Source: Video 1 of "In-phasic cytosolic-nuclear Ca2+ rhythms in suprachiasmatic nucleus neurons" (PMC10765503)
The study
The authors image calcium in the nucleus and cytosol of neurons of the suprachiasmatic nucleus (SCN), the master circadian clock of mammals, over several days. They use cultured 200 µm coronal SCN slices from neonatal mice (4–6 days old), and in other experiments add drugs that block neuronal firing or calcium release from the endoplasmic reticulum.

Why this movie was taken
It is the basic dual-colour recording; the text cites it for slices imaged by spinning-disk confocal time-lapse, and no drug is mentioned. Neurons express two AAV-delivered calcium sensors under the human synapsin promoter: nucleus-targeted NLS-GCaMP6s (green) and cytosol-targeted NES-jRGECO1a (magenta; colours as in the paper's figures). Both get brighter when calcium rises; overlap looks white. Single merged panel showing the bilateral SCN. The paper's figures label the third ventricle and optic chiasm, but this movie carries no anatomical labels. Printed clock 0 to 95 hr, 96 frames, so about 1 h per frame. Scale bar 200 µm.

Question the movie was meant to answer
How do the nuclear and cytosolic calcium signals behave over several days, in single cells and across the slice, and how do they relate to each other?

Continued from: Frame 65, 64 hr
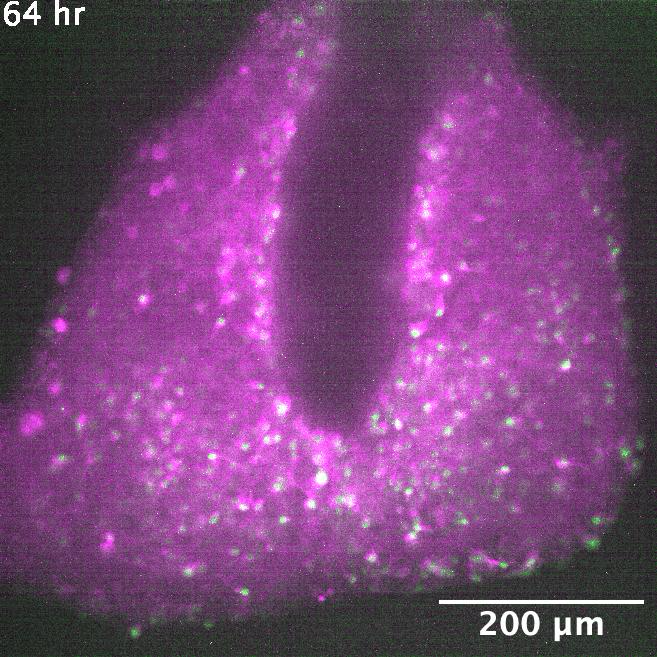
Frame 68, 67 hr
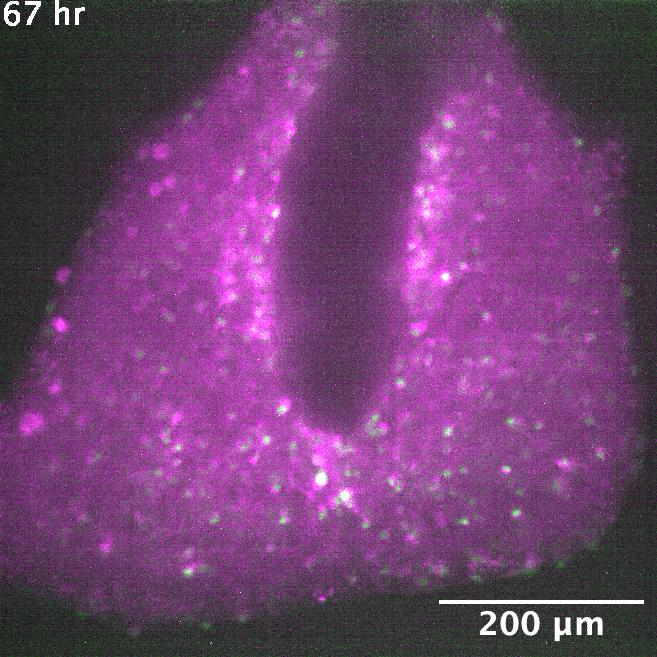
The ventral SCN drops into its third low-calcium phase. The diffuse glow flanking the ventricle floor fades in both lobes, and by 67 hr the tissue resembles the troughs entered near 21 and 45 hr, a repeat of about 23 h. Neurons again leave individually: the cell below the bright late-phased one falls between 65 and 66 hr, a lateral neuron bright since 61 hr weakens at 66 hr and is dark by 67 hr, and a neuron with a process in one lobe loses its bright signal between 66 and 67 hr. The lateral neuron's exits, at 20–21, 43–44 and 66–67 hr, are 23 h apart. Mainly nuclear border cells also drop out.

During some exits NLS-GCaMP6s fades before NES-jRGECO1a. One cell beside the floor is mainly cytosolic at 66 hr and nearly gone at 67 hr; one low on the wall keeps cytosolic signal at 67 hr after its nucleus dims, as it did near 19–21 and 43–44 hr. Nuclear calcium could fall first, but jRGECO1a's higher baseline fluorescence is a simpler explanation, especially as the wall cell's cytosolic signal persisted through the previous trough.

Just beneath the ventricle, the intensely bright neuron persists and a neighbour sharpens into a bright soma by 67 hr, extending the late phase, while the wall clusters stay high.

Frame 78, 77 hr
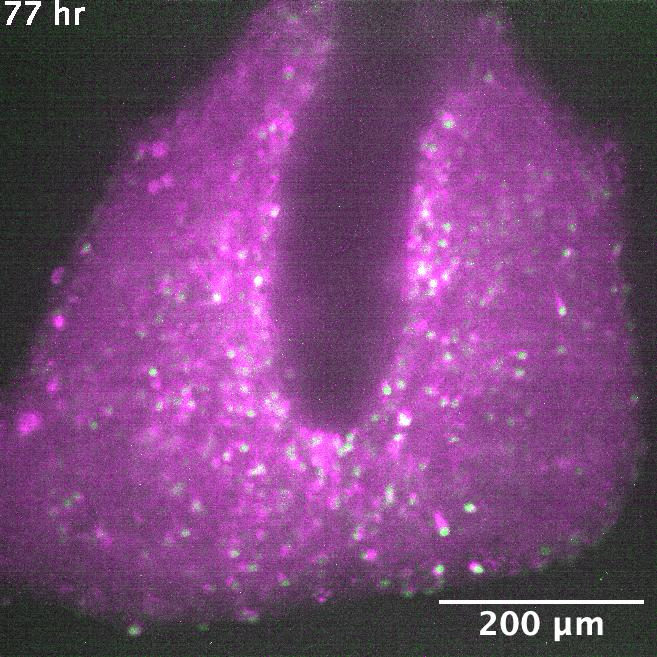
The SCN passes its third trough and begins a fourth cycle, again from the periventricular regions. Ventral NLS-GCaMP6s nuclei are sparse at 70-72 hr; the wall clusters then broaden, more in one lobe. Between 75 and 77 hr, tissue flanking and beneath the floor fills with cells bright in both sensors, about 23 h after the previous rise.

The intensely bright late-phased neuron just beneath the ventricle holds until 73 hr, shrinks to a dimmer signal at 74 hr and is lost by 75 hr; its neighbour fades over the same hours. High since 62 hr, it stays up about 12 h, after high phases of about 11 h in the two cycles before, against 3 to 5 h for the ventral neuron with a process, so neurons probably differ in high-phase duration as well as timing. That ventral neuron returns at 75 hr, its fourth appearance, and the lateral neuron with a process shows both sensors by 71 hr, 23 to 24 h after its last onset.

A mainly nuclear ventral border cell is bright during its neighbours' trough, strongest at 70-71 hr, then fades: an out-of-phase clock or an isolated episode.

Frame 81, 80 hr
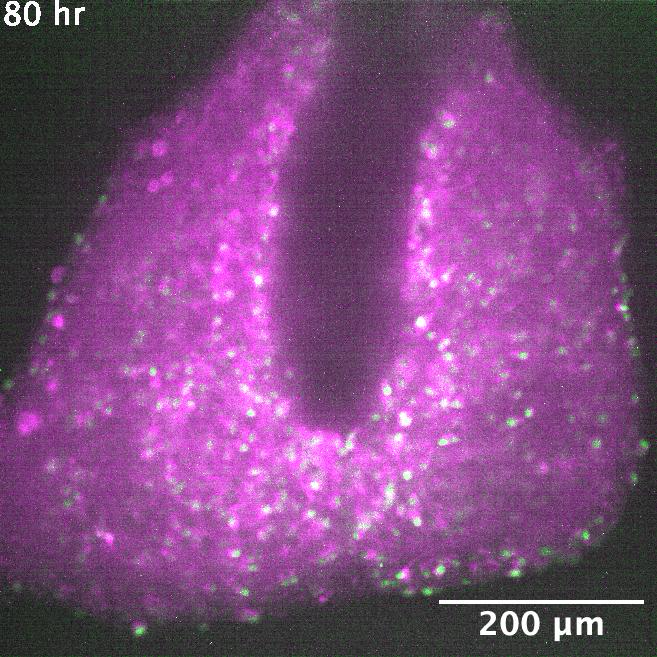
The ventral SCN is climbing toward its fourth calcium peak while its earliest clocks already leave. Flanking and beneath the ventricle floor, NLS-GCaMP6s nuclei and NES-jRGECO1a signal build together, as one wall cluster loses many bright nuclei. By 80 hr the tissue most resembles its state at 57 hr, about 23 h earlier.

The ventral neuron with a process stays high to 78 hr; by 79 hr its nucleus has dimmed while some cytosolic signal remains, and by 80 hr both are gone. If it is one cell, its four exits are roughly 25, 24 and 22 h apart, averaging just under 24 h; the hourly sampling adds about an hour of uncertainty to each interval. A nuclear-bright neighbour drops out an hour later, and the lateral neuron with a process has largely faded by 78-79 hr. In contrast, a wall neuron becomes bright in both sensors by 79 hr and one below the floor by 80 hr, much as cells in these regions did by 57 hr.

Mainly nuclear cells along the ventral and lateral border multiply at 79-80 hr, a fourth daily return, so these cells are rhythmic whatever causes their nuclear bias.

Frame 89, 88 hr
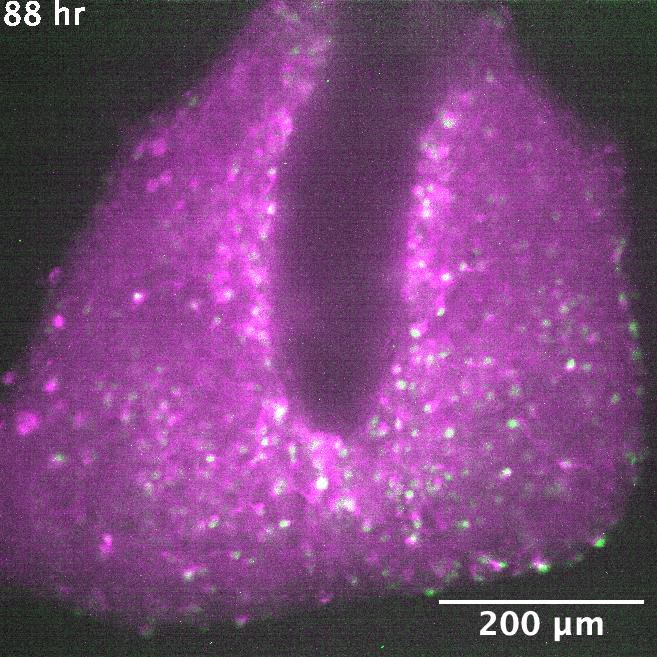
The SCN passes its fourth population calcium peak and starts down. Tissue flanking and beneath the ventricle floor is brightest at about 83-84 hr, then fades by 88 hr in NLS-GCaMP6s and NES-jRGECO1a together. The peaks since 14-15 hr average about 23 h apart, with no obvious loss of coherence. The lobe that fills later does not empty later: both pass the midpoint of their fall at about 88 hr, as in earlier cycles, so the lobes differ in when they switch on more than in when they switch off. Mainly nuclear border cells stay strong to about 85 hr and then thin out.

Neighbours hand over sharply. On one wall, the neuron bright since 79 hr is joined by an adjacent cell by 84 hr and lost by 85 hr, while that cell persists. Beneath the floor, a lower cell is bright at 85 hr but fades by 88 hr, as its neighbour becomes intensely bright in both sensors by 86–87 hr. This succession has now run in all four cycles, so fine-scale phase differences, probably partly cell-intrinsic, survive coupling. A lateral neuron returns by 85 hr. The wall clusters stand out as the ventral glow fades, though their nuclear signal is near its low point and their cytosolic signal flat.

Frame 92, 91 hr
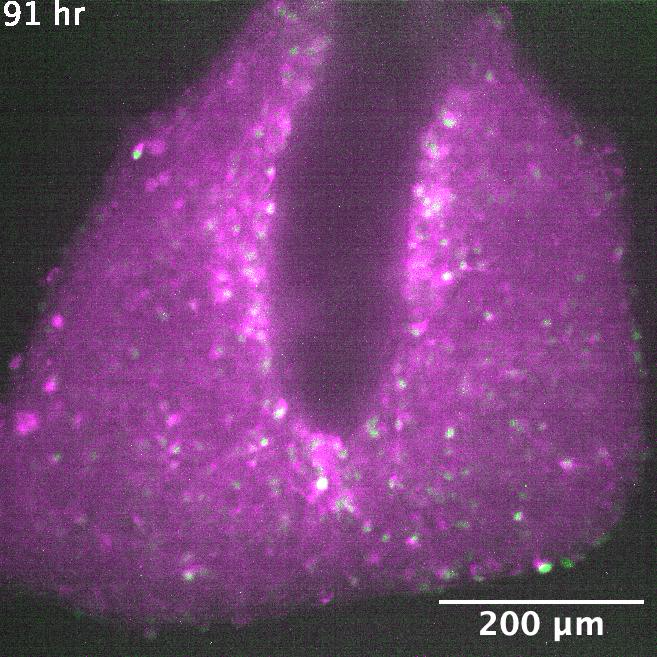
The ventral SCN enters its fourth low-calcium phase, about 23 h after the fall completed near 67 hr, so the population clock still holds its phase order after nearly four days. The diffuse glow flanking the ventricle floor fades in both lobes, and most small NLS-GCaMP6s nuclei go with it. Single exits are again staggered: the lateral neuron bright since 85 hr weakens from 88 hr and is dark by 90 hr, 23 h after its last exit, a cell below the floor is lost by 90 hr, and others hold out until 91 hr.

A neuron low on one wall keeps NES-jRGECO1a signal as its nucleus dims by 91 hr, probably the cell that did so in each earlier cycle. Such a repeat makes chance less likely, but jRGECO1a's baseline fluorescence could still explain it.

The late-phased neuron beneath the ventricle stays intensely bright, and the wall clusters remain high. A neuron at the dorsolateral edge switches on at 89–90 hr with strong nuclear signal, against the falling ventral population. It is probably the one bright at 49–55 and 70–76 hr; its onsets are about 20–21 h apart, against 23 h for the population, so its clock may run fast and largely uncoupled. Intrinsic periods are known to vary among SCN cells (PMC10465001).

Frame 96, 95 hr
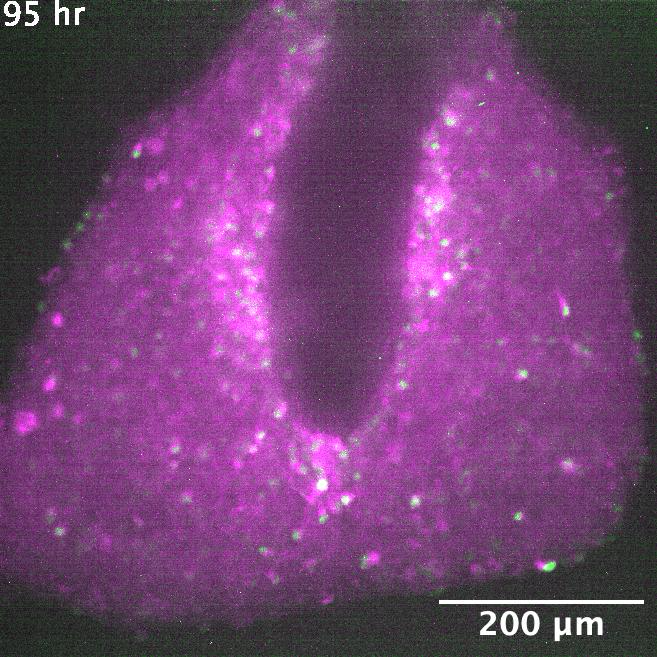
The SCN ends the recording in its fourth ventral low-calcium phase, with phase order still intact. Around the ventricle floor, remaining cells leave individually: one beside it loses both sensors by 94 hr, and a mainly nuclear neighbour fades by 95 hr. In the wall clusters NLS-GCaMP6s climbs again, probably leading a fifth cycle.

Beneath the ventricle, the late-phased neuron stays intensely bright, and a lower neighbour becomes bright in both sensors by 94 hr, as another ventral neuron does. The recording stops before the late cell's expected exit.

The lateral neuron with a process probably returns, faint and mainly cytosolic at 93 hr and bright in both sensors at 94 hr, 22–23 h after its last onset. It resembles the 47-48 hr sequence; another lateral cell gains nuclear signal after weaker cytosolic signal. Brief nuclear delays are possible, but sensor baseline and sensitivity could explain them. Overall, nucleus and cytosol cycle together within about an hour in most cells.

Mainly nuclear cells along one dorsolateral border, seen there at 70–76 hr too, reappear by 92–93 hr, opposing the ventral trough, so they are probably out-of-phase clocks rather than a single episode; the bright neuron at that edge begins to fade at 95 hr. A strongly nuclear ventral border cell also stays bright to the end.

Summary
SCN neurons carry their own transcriptional clocks. From other work, these raise firing and calcium entry in the circadian day, and coupling aligns their phases. In this slice, the population completed four calcium cycles. Ventral tissue around the ventricle floor peaked near 14, 37, 60 and 83 hr, a period of about 23 h, with minima near 24, 47 and 70-71 hr and a fourth low phase at the end. Nuclear signal along the ventricular walls peaked some 7-9 h before the ventral tissue in each cycle (near 5-7, 28-29, 51-52 and 75-76 hr), ventral and lateral cells followed, and a small group beneath the ventricle came up late and stayed bright into the trough. This agrees with the dorsomedial-to-ventrolateral calcium wave of other slices (PMC3666084). Some compact wall cells instead kept a ventral-like phase, perhaps the delayed periventricular strip also reported (PMC5290527). One lobe rose 1-3 h after the other in every cycle, yet both fell together. The order recurred daily, so coupling probably holds staggered phases rather than full synchrony, although fixed regional differences could look the same as a travelling wave. Individual neurons often switched within about an hour. Exits of a ventral neuron with a process, if one cell throughout, averaged just under 24 h apart; a lateral one left about every 23 h.

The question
The movie answers this partly. It clearly shows daily calcium rhythms in the population and strongly suggests them in single cells: compare the low phases at 21, 45, 67 and 91 hr with the wall rise at 52 hr. In most visible cells, NLS-GCaMP6s and NES-jRGECO1a rise and fall together within about an hour, as expected if calcium equilibrates through nuclear pores. Regional averages reach half their rise at the same hour or up to an hour later in the nucleus, and half their fall within half an hour; a steeper nuclear sensor could produce this without any calcium lag. Cytosolic signal sometimes preceded or outlasted nuclear signal (29, 47, 79, 93 hr). In one wall cell it outlasted nuclear signal in all four cycles and persisted through troughs, which suggests baseline fluorescence. Both signals' troughs and peaks climbed through the recording, probably accumulating sensor, and the cytosolic display saturates in the brightest tissue, so amplitudes cannot be compared; shorter lags and spikes are not resolved. Without drugs, the calcium source remains untested.

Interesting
First, a dorsolateral-edge neuron, weak at 28-33 hr and bright at 49-55, 70-76 and from 89-90 hr, returned about every 20-21 h and drifted ahead of the 23 h population. It may be a fast clock escaping coupling, since intrinsic periods vary among SCN cells (PMC10465001). Identity is fairly secure because it keeps its place beside steady neighbours, but three or four bouts are few. Longer recordings and cell-type staining would test it.

Second, adjacent neurons just beneath the ventricle handed over in the same order in all four cycles (11-14, 35-37, 59-62 and 84-87 hr). Phase may be partly cell-intrinsic or set by local wiring. Tracking these cells while blocking VIP signalling or firing, or after dissociation, would separate the two.

Third, high-phase duration differed consistently, 3-5 h in the ventral neuron with a process, 7-9 h in the lateral one and 11-13 h in a late-phased cell, with abrupt transitions. This could reflect excitability or cell type, but a nonlinear sensor or focus drift could sharpen or shorten it. Faster z-stack imaging with simultaneous firing records would test this. Mainly nuclear border cells also cycled daily, some on a dorsolateral border against the ventral trough; swapping sensor targeting would show whether their nuclear bias is real.

